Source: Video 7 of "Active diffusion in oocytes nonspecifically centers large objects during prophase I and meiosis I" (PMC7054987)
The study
The authors inject passive objects (oil droplets, fluorescent latex beads) into living mouse oocytes, follow their motion, and compare it with 3D simulations, to test how the actin-containing cytoplasm acts on objects of different sizes at different stages of meiosis.

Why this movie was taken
It shows an oocyte not treated with an actin drug, from an OF1 mouse; a companion movie shows an oocyte treated with cytochalasin D. A droplet of inert oil (Fluorinert FC-70) was injected while the oocyte was arrested in prophase I, and the oocyte was then allowed to resume meiosis and enter meiosis I. Single panel, transmitted light, no fluorescent marker, 37°C. The droplet is not labelled in the frames; it is described as round. One frame every 20 min; the printed clock runs from 00:00 to 16:40 h (the caption says 14 h). In the related figure time zero is nuclear envelope breakdown; whether the movie's clock starts exactly there is not stated. Scale bar 10 µm.

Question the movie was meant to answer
Does the position of an inert droplet change while the oocyte is in meiosis I, and if so how, and how does the oocyte itself progress with the droplet inside?

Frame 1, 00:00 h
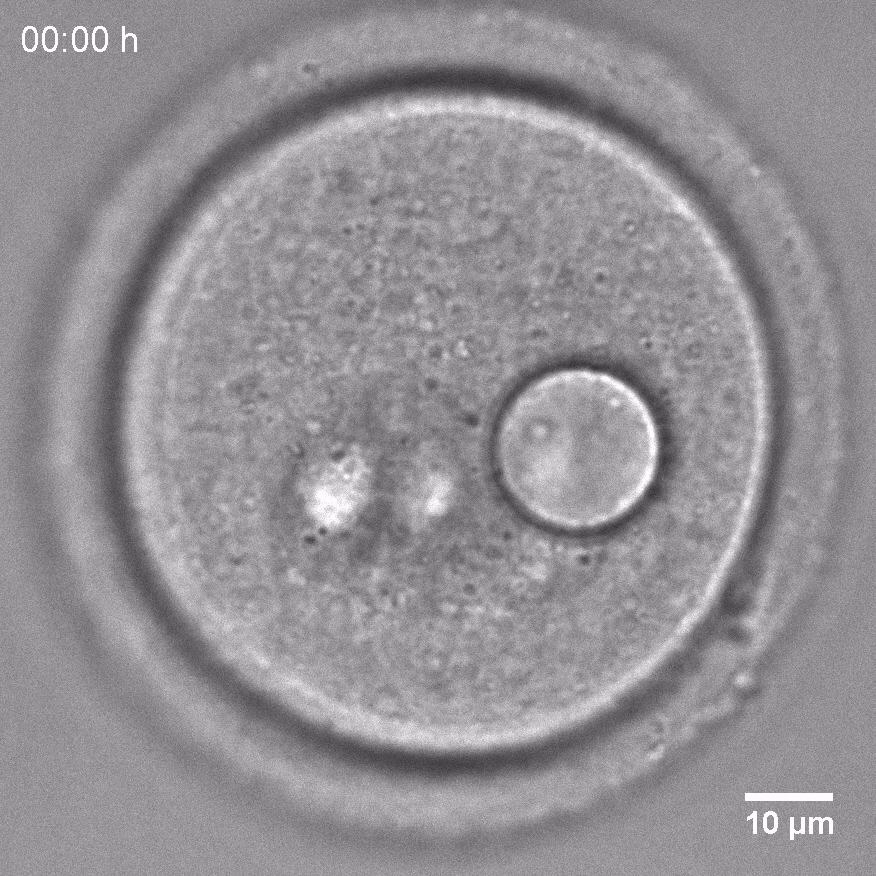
This is a fully grown mouse oocyte, about 74 µm across, inside its zona pellucida. In other work on prophase I oocytes, a cytoplasmic actin mesh, nucleated by formins and Spire and stirred by myosin Vb-driven vesicles, moves the nucleus to the centre, probably through a gradient of activity that pushes harder from the cortex side. After nuclear envelope breakdown, microtubules build the spindle. Actin and myosin then help carry it to the cortex, where a very unequal division releases a small polar body.

The oil droplet has no motors, receptors or chromosomes, so any directed drift must come from the surrounding cytoplasm. The experiment asks whether that force persists in meiosis I, with actin left intact here.

The round, sharply refractile body is most likely the droplet, about 18 µm wide. It sits off-centre, roughly 15 µm from the middle of the cell, with cytoplasm between it and the cortex. No intact nucleus with a nucleolus can be seen in this plane, which fits envelope breakdown but does not prove it. Two diffuse bright bodies on the droplet's inward side are unidentified, perhaps out-of-focus oil. The cortex is smooth and round and no polar body is visible, so the oocyte has not visibly divided.

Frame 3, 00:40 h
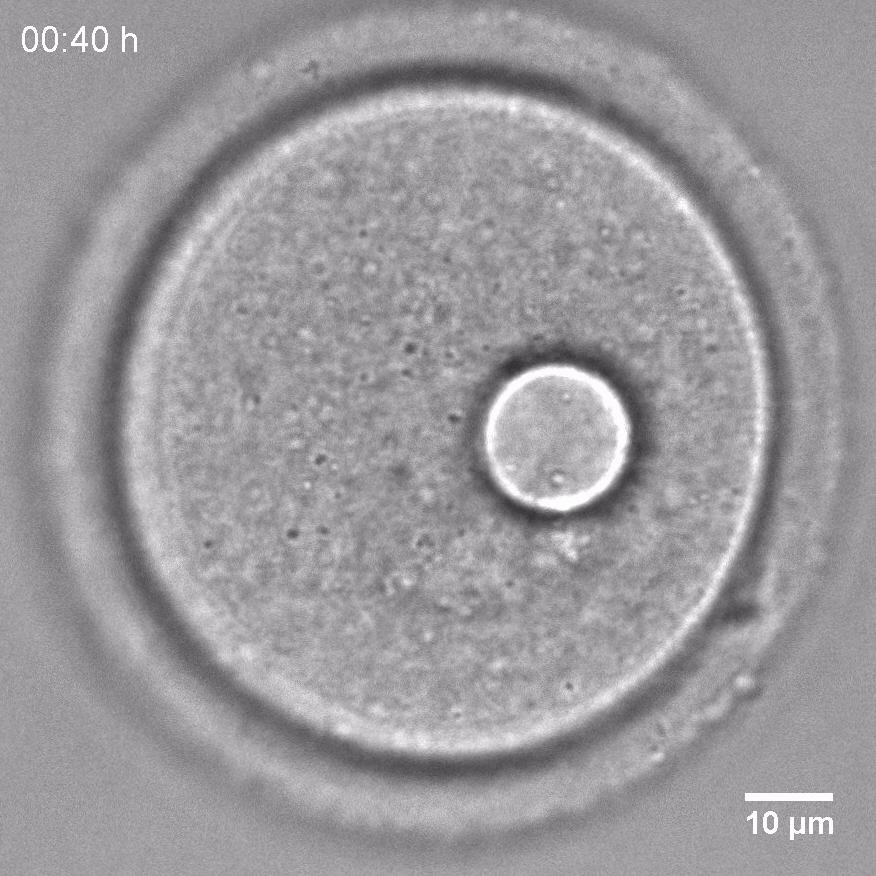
The oocyte's cytoplasm appears to be carrying the droplet inward. Its centre moves from about 15.5 µm to 13 µm from the middle of the cell over 40 min, by roughly 1.7 µm in the first 20 min and 1.2 µm in the next, while the oocyte outline stays in place. The droplet looks slightly smaller, with a thicker rim, most likely because the focus changed early in the interval. The inward step continues once the focus is similar, so refocusing alone does not explain it.

Since inert oil cannot pull itself, the push probably comes from actin- and myosin-driven cytoplasmic activity, stronger on the cortical side, as proposed for nuclear centring in prophase I. Two steps cannot yet exclude a random active drift or bulk flow, and actin itself is not visible.

The two bright bodies disappear by 00:20, probably out of the focal plane, and their identity remains open. The oocyte stays round with no polar body, and no intact nucleus or clear spindle can be made out.

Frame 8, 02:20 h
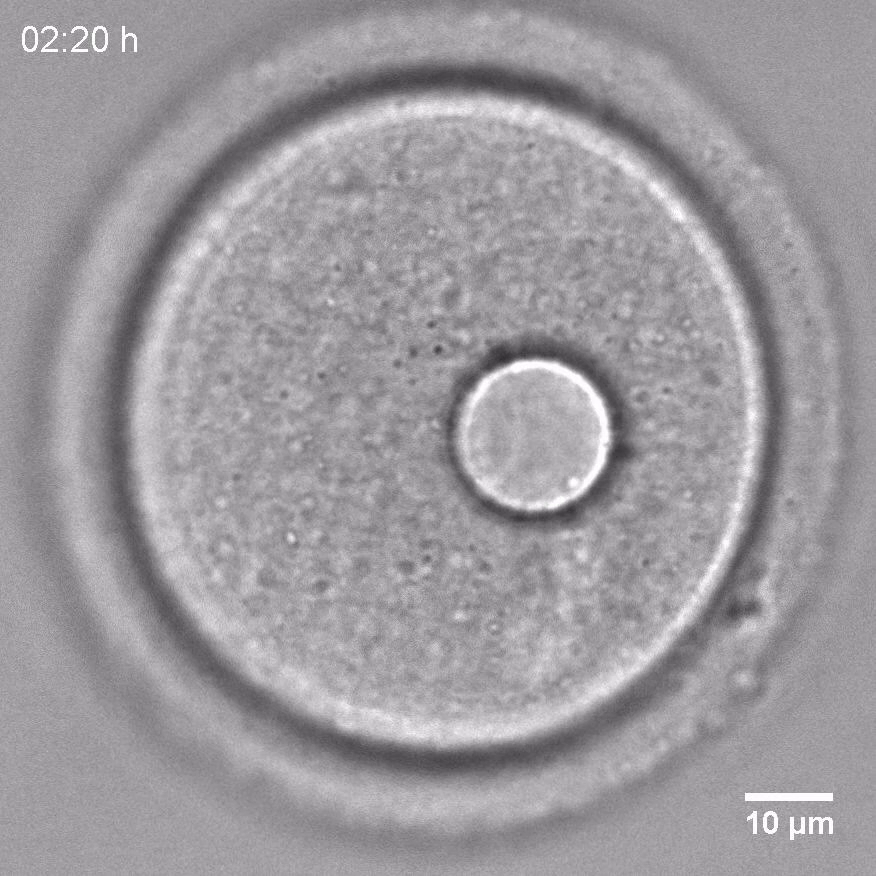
The cytoplasm keeps carrying the droplet inward, but more slowly: its centre goes from about 13 to 10.5 µm from the middle of the oocyte in 100 min, roughly 0.5 µm per 20-min step, about half the earlier pace. The repeated steps in one direction, with the zona and the cell's middle in place, make a purely random drift less likely. A centring push that weakens as the activity on the droplet's two sides evens out would slow like this, although a thinning or less active actin mesh could too. Slow bulk flow remains possible, because the granules cannot be followed between frames. The droplet's slight apparent widening probably reflects focus, since inert oil should not grow.

The oocyte itself draws in slightly on all sides, by roughly 0.5–1 µm, so its cross-section falls by about 4%. In other work, mouse oocytes release their tight attachment to the zona early in maturation and start to control their own volume (PMC5429605). Volume loss is possible here, as is slow flattening or a focus change.

Beside the droplet, toward the cortex but off its line of travel, a pale, granule-poor patch becomes a fainter, more elongated zone by 01:40–02:20. This might be an early spindle region excluding organelles, but without a microtubule or DNA marker that is a guess. The oocyte remains round and undivided.

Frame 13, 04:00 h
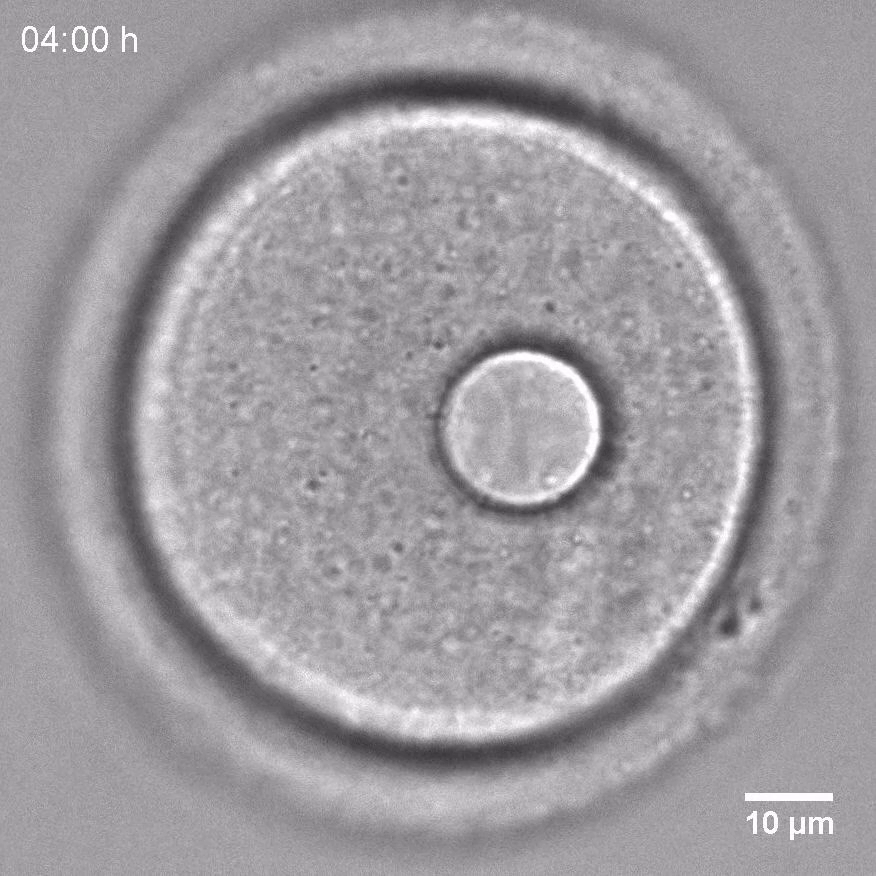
The cytoplasm is still bringing the droplet toward the middle, but the drift is losing speed. Its centre goes from about 10 to 8.5 µm from the oocyte's centre over 100 min, roughly 0.3 µm per 20-min step, and after 03:20 the movement is close to the measurement error. A centring push weakening as its imbalance shrinks could explain this, but the droplet remains clearly off-centre, so a less active or more resistant cytoplasm is equally possible.

The oocyte keeps drawing in on most sides, and its cross-section is now about 8% smaller than at 00:20. The retreat becomes uneven: on one side, lateral to the droplet's path, the cortex draws in by about 1.5 µm, against 0.2–0.9 µm elsewhere, slightly flattening the oocyte. Volume loss would act on the whole outline, but not on one side more than the others. In other work, mouse oocytes thicken cortical actin in meiosis I, which excludes myosin II and lowers cortical tension (PMC7125192); a softer cortex may deform more easily, though tilt or refocusing could mimic it. The retreat slightly shifts the cell's centre, so distances carry that uncertainty.

The faint pale zone persists without a recognisable spindle shape, leaving its identity unresolved. No polar body has formed.

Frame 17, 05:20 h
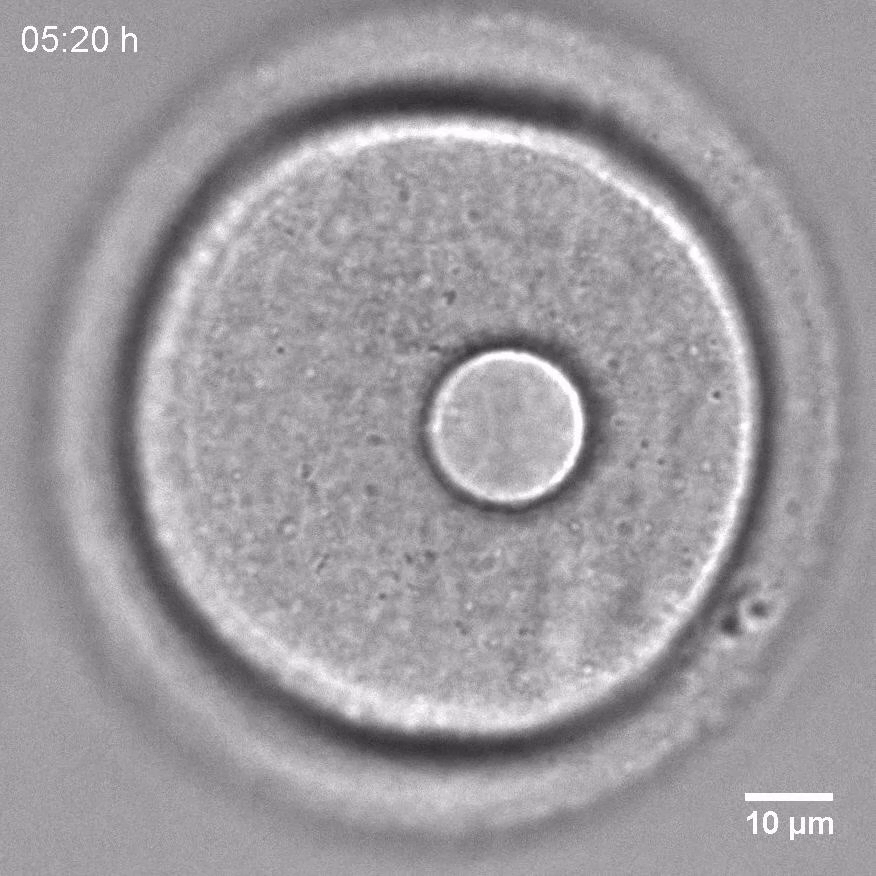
The oocyte's cytoplasm is still moving the droplet inward, at a steady pace. The droplet shifts about 0.4 µm in every 20-min step, going from about 8.5 to 7 µm from the cell's middle, with its width and focus nearly unchanged. This corrects my suggestion that the drift was fading toward a stop: the slow stretch after 03:20 was a lull or measurement error. A cytoplasm that had simply stiffened or lost its activity fits less well. Persistent active pushing, biased toward the centre, is favoured, though without labelled actin the source of the force is inferred.

The cortex lateral to the droplet's path draws in by roughly another 1.5 µm, progressively, and flattens further toward the droplet's side. Because the zona pellucida stays put, a real change in cortical shape is more likely than stage drift, perhaps from cortical actin remodelling, though slow tilt remains possible.

The pale zone stays streaky and unresolved, so the spindle cannot be located. No polar body has formed.

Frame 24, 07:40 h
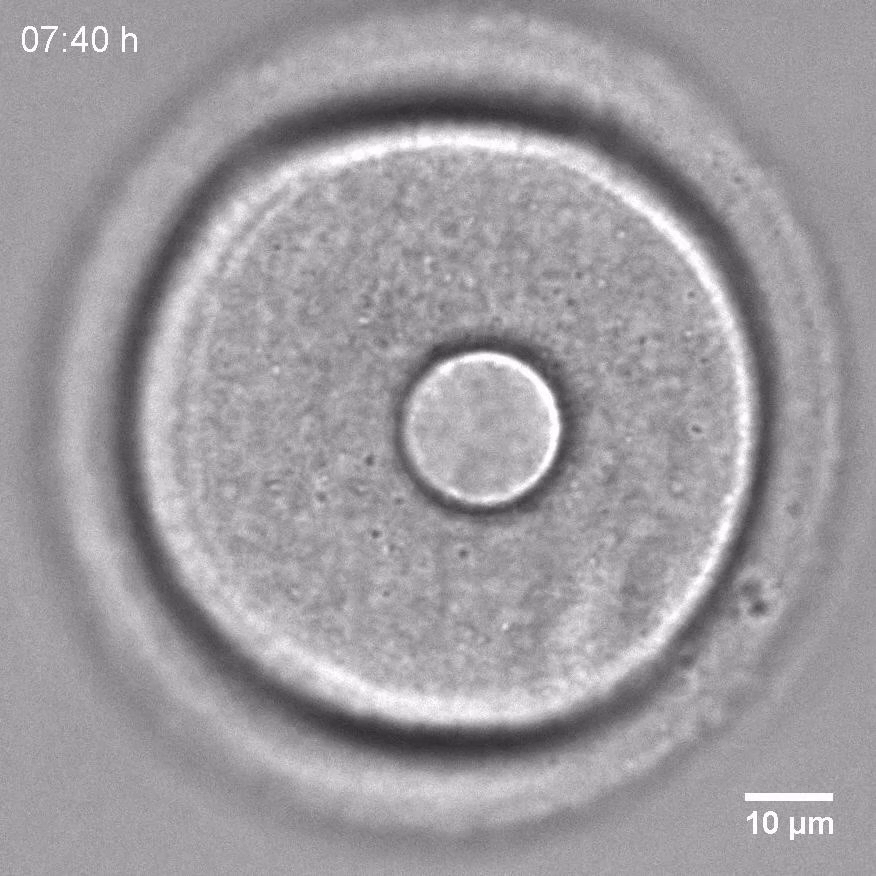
The oocyte's cytoplasm has brought the droplet close to the cell's middle, about 4 µm away compared with 7 µm at 05:20. The average remains about 0.4 µm per 20-min step, but most of the advance comes before 06:40, with a near-stall until 07:20 and a small step after. Uneven steps with a consistent direction suit many fluctuating active kicks with a slight inward bias, probably from actin and myosin activity. The late slowing could mean that bias is balancing out near the centre, though an earlier lull proved temporary.

The streaky pale zone stays near the same stretch of cortex as the droplet leaves it. If it lies in the cytoplasm, this weakly argues against the whole interior drifting together; whether it is spindle remains unknown.

The cortex draws in about 1 µm on both flanks of the drift path, making the oocyte slightly less round, possibly by cortical actin remodelling, although focus could contribute. No polar body has formed.

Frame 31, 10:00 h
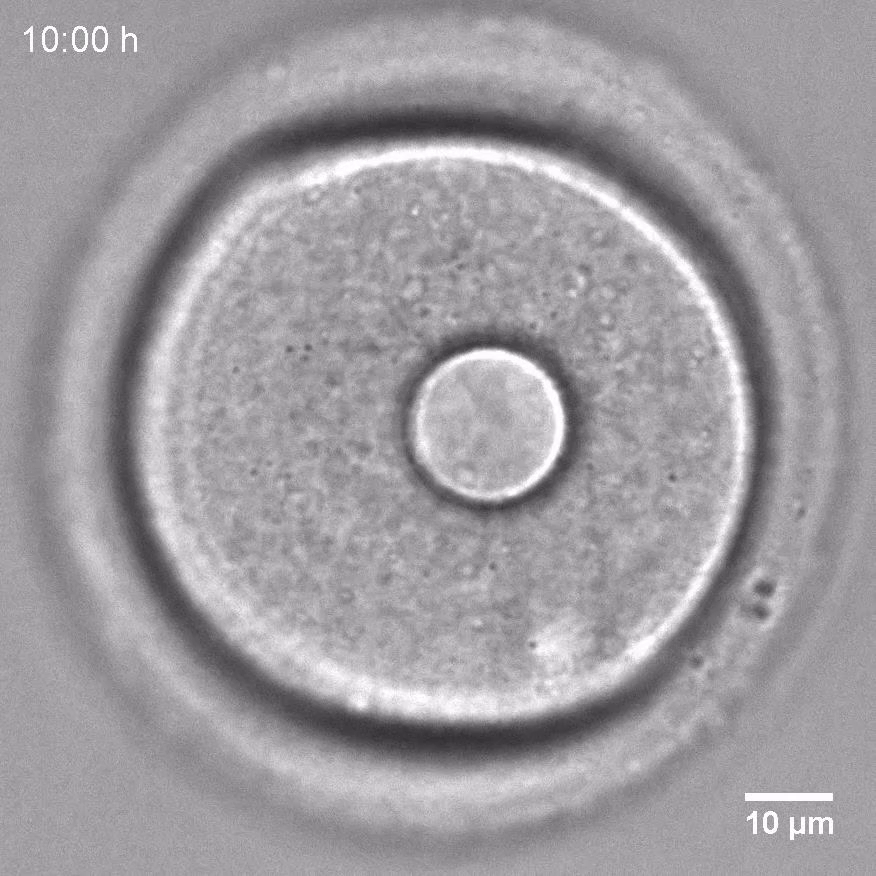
The cytoplasm has stopped bringing the droplet inward but has not immobilised it. From 07:40 to 09:40 the droplet stays within about 1 µm, roughly 4 µm from the cell's middle. This suits a centring bias that has nearly balanced out, leaving active fluctuations, though weakening cytoplasmic activity would look similar.

At 10:00 the droplet appears about 1.7 µm further from the cell's middle, in a single step. The cytoplasm is not clearly responsible, because the zona and oocyte shift together by about 0.7 µm in the same step, specks in the zona change their appearance, and the pale patch moves about 2 µm the opposite way to the droplet. A small roll or refocusing of the whole oocyte, with droplet and patch at different depths, would explain all of this.

The pale, granule-poor zone loses its long streaks and becomes a smaller, brighter patch near the cortex from about 09:20, before that jolt. This could be part of a spindle approaching the cortex, as known from other oocytes, but there is no spindle outline or chromosome label.

By 09:40 the cortex near this patch and the cortex opposite have each drawn in by about 1 µm, making the oocyte more oval, about 70 by 66 µm, and widening the gap beneath the zona. Cortical actomyosin remodelling or continuing volume loss could be the cause. No polar body or cleavage furrow is visible.

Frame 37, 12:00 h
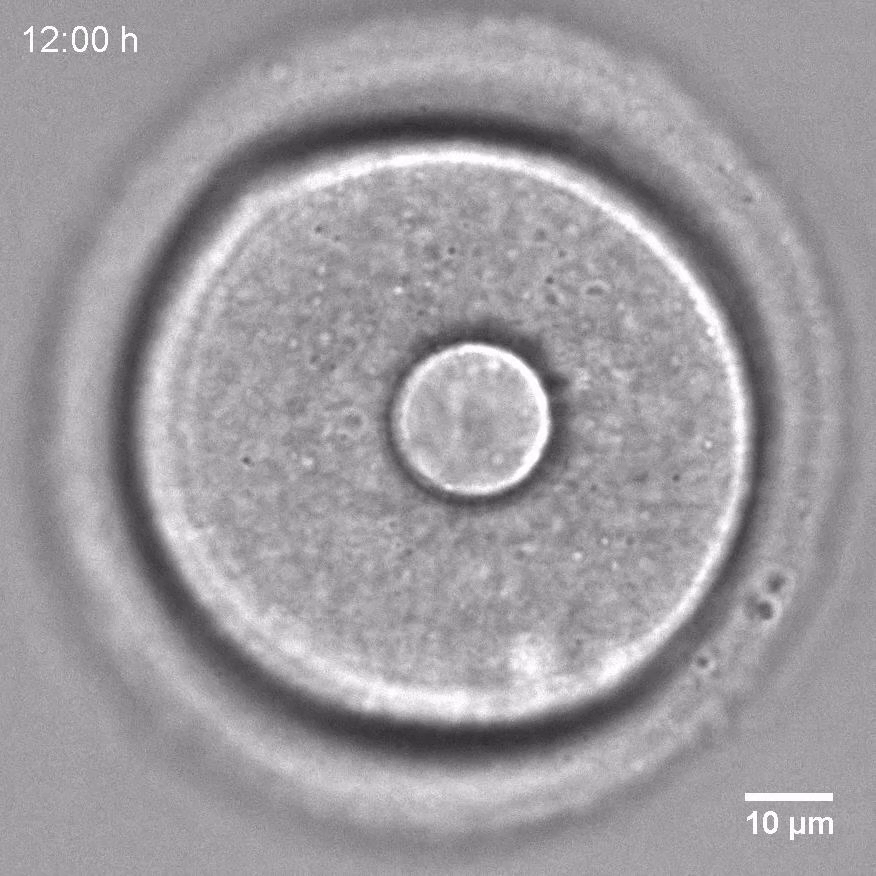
The oocyte's cytoplasm holds the droplet almost still for an hour, then moves it inward again. The droplet shifts about 1 µm toward the middle between 11:00 and 11:20 and another 0.5 µm by 11:40, this time with the zona and the oocyte outline steady, so the move belongs to the interior. By 12:00 it steps about 1 µm sideways, ending roughly 4 µm from the centre. This fits active kicks, probably actomyosin-driven, with only a weak centring bias left this close to the middle.

The granule-poor patch creeps about 3 µm, slightly toward the nearby cortex while the droplet is still, then mostly along it between 11:00 and 11:40. That larger part comes at the same time and in the same direction as the droplet's inward move, so a shared cytoplasmic flow, or a slight turn of the cell, may carry both. At 12:00 only the droplet moves, so they are not rigidly linked. The patch's identity remains unproven, and spindle migration is only one possibility.

The cortex changes little, and no polar body is visible. In other work, mouse oocytes extruded one about 8 h after envelope breakdown (PMC8077531), so division may be late, or out of plane, or the clock may have started before breakdown.

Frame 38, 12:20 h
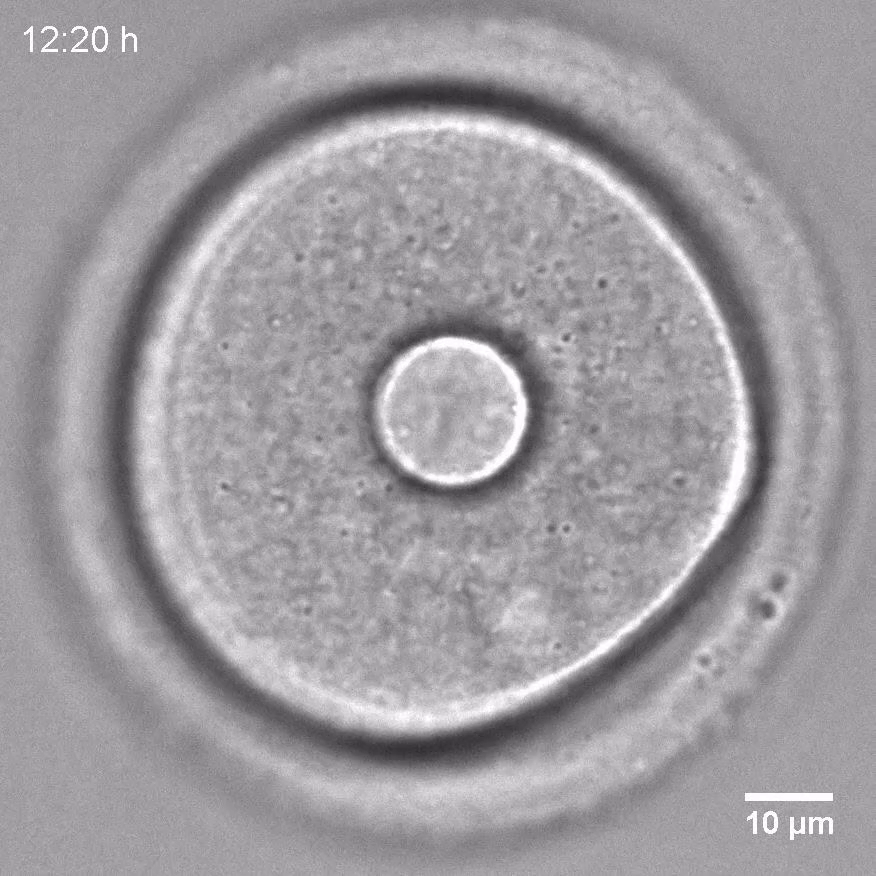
The oocyte abruptly reshapes itself, probably as it begins its unequal division. In one 20-min step, the cortex on the side of the granule-poor patch draws in by about 3 µm over a broad arc and flattens, leaving a blunt shoulder at one end. The opposite cortex swells outward by about 4 µm, reversing its earlier slow retreat, while the zona stays put. Contraction on one side pushing cytoplasm toward the other would explain this. In other work on mouse oocytes, actin polymerised at anaphase I drives the spindle into the cortex and makes it protrude (PMC6168559), so the blunt shoulder may be an early protrusion. Rotation within the zona could contribute, but no furrow or polar body is visible.

The interior moves with the reshaping. The patch is displaced inward by about 5 µm, further than the cortex beside it, and fades, which is not how a spindle fixed to that cortex should behave. The droplet moves about 2.7 µm away from the shoulder, further than in recent steps. Because the cell's middle shifts the same way, it ends roughly 3 µm off-centre, little changed. Bulk displacement of cytoplasm probably carries both, so this step says little about the centring bias.

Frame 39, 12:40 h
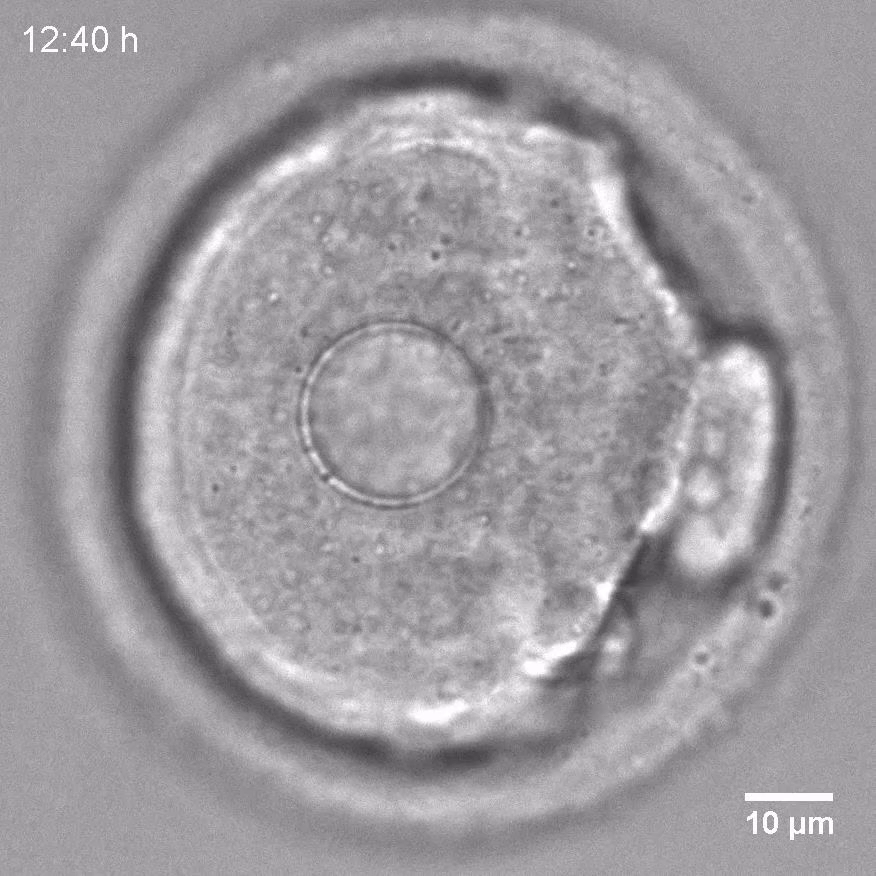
The oocyte has divided very unequally: within this 20-min step it pushes out what is almost certainly the first polar body, about 11 by 26 µm, at the blunt shoulder seen at 12:20. A boundary separates it from the oocyte, though final severing cannot be judged. In other work, an actomyosin ring near the cortex-anchored anaphase spindle pinches off this small cell. Here the cortex flattens and ruffles on both flanks, suggesting strong contraction around the site, while the far side stays round.

The polar body emerges about 30 µm from the granule-poor patch, and a pale zone persists there, so the spindle reading of that patch now looks doubtful.

The oocyte keeps the droplet, which moves about 6–7 µm away from the polar body. The cell's middle shifts the same way, leaving it only about 2 µm off-centre. Displaced cytoplasm probably carries it, although rotation could contribute. The droplet also changes abruptly from about 17 to 21 µm in apparent width and loses its bright, thick rim, while the far side of the zona looks the same. Oil cannot grow, so the reshaping has probably moved it in depth as well.

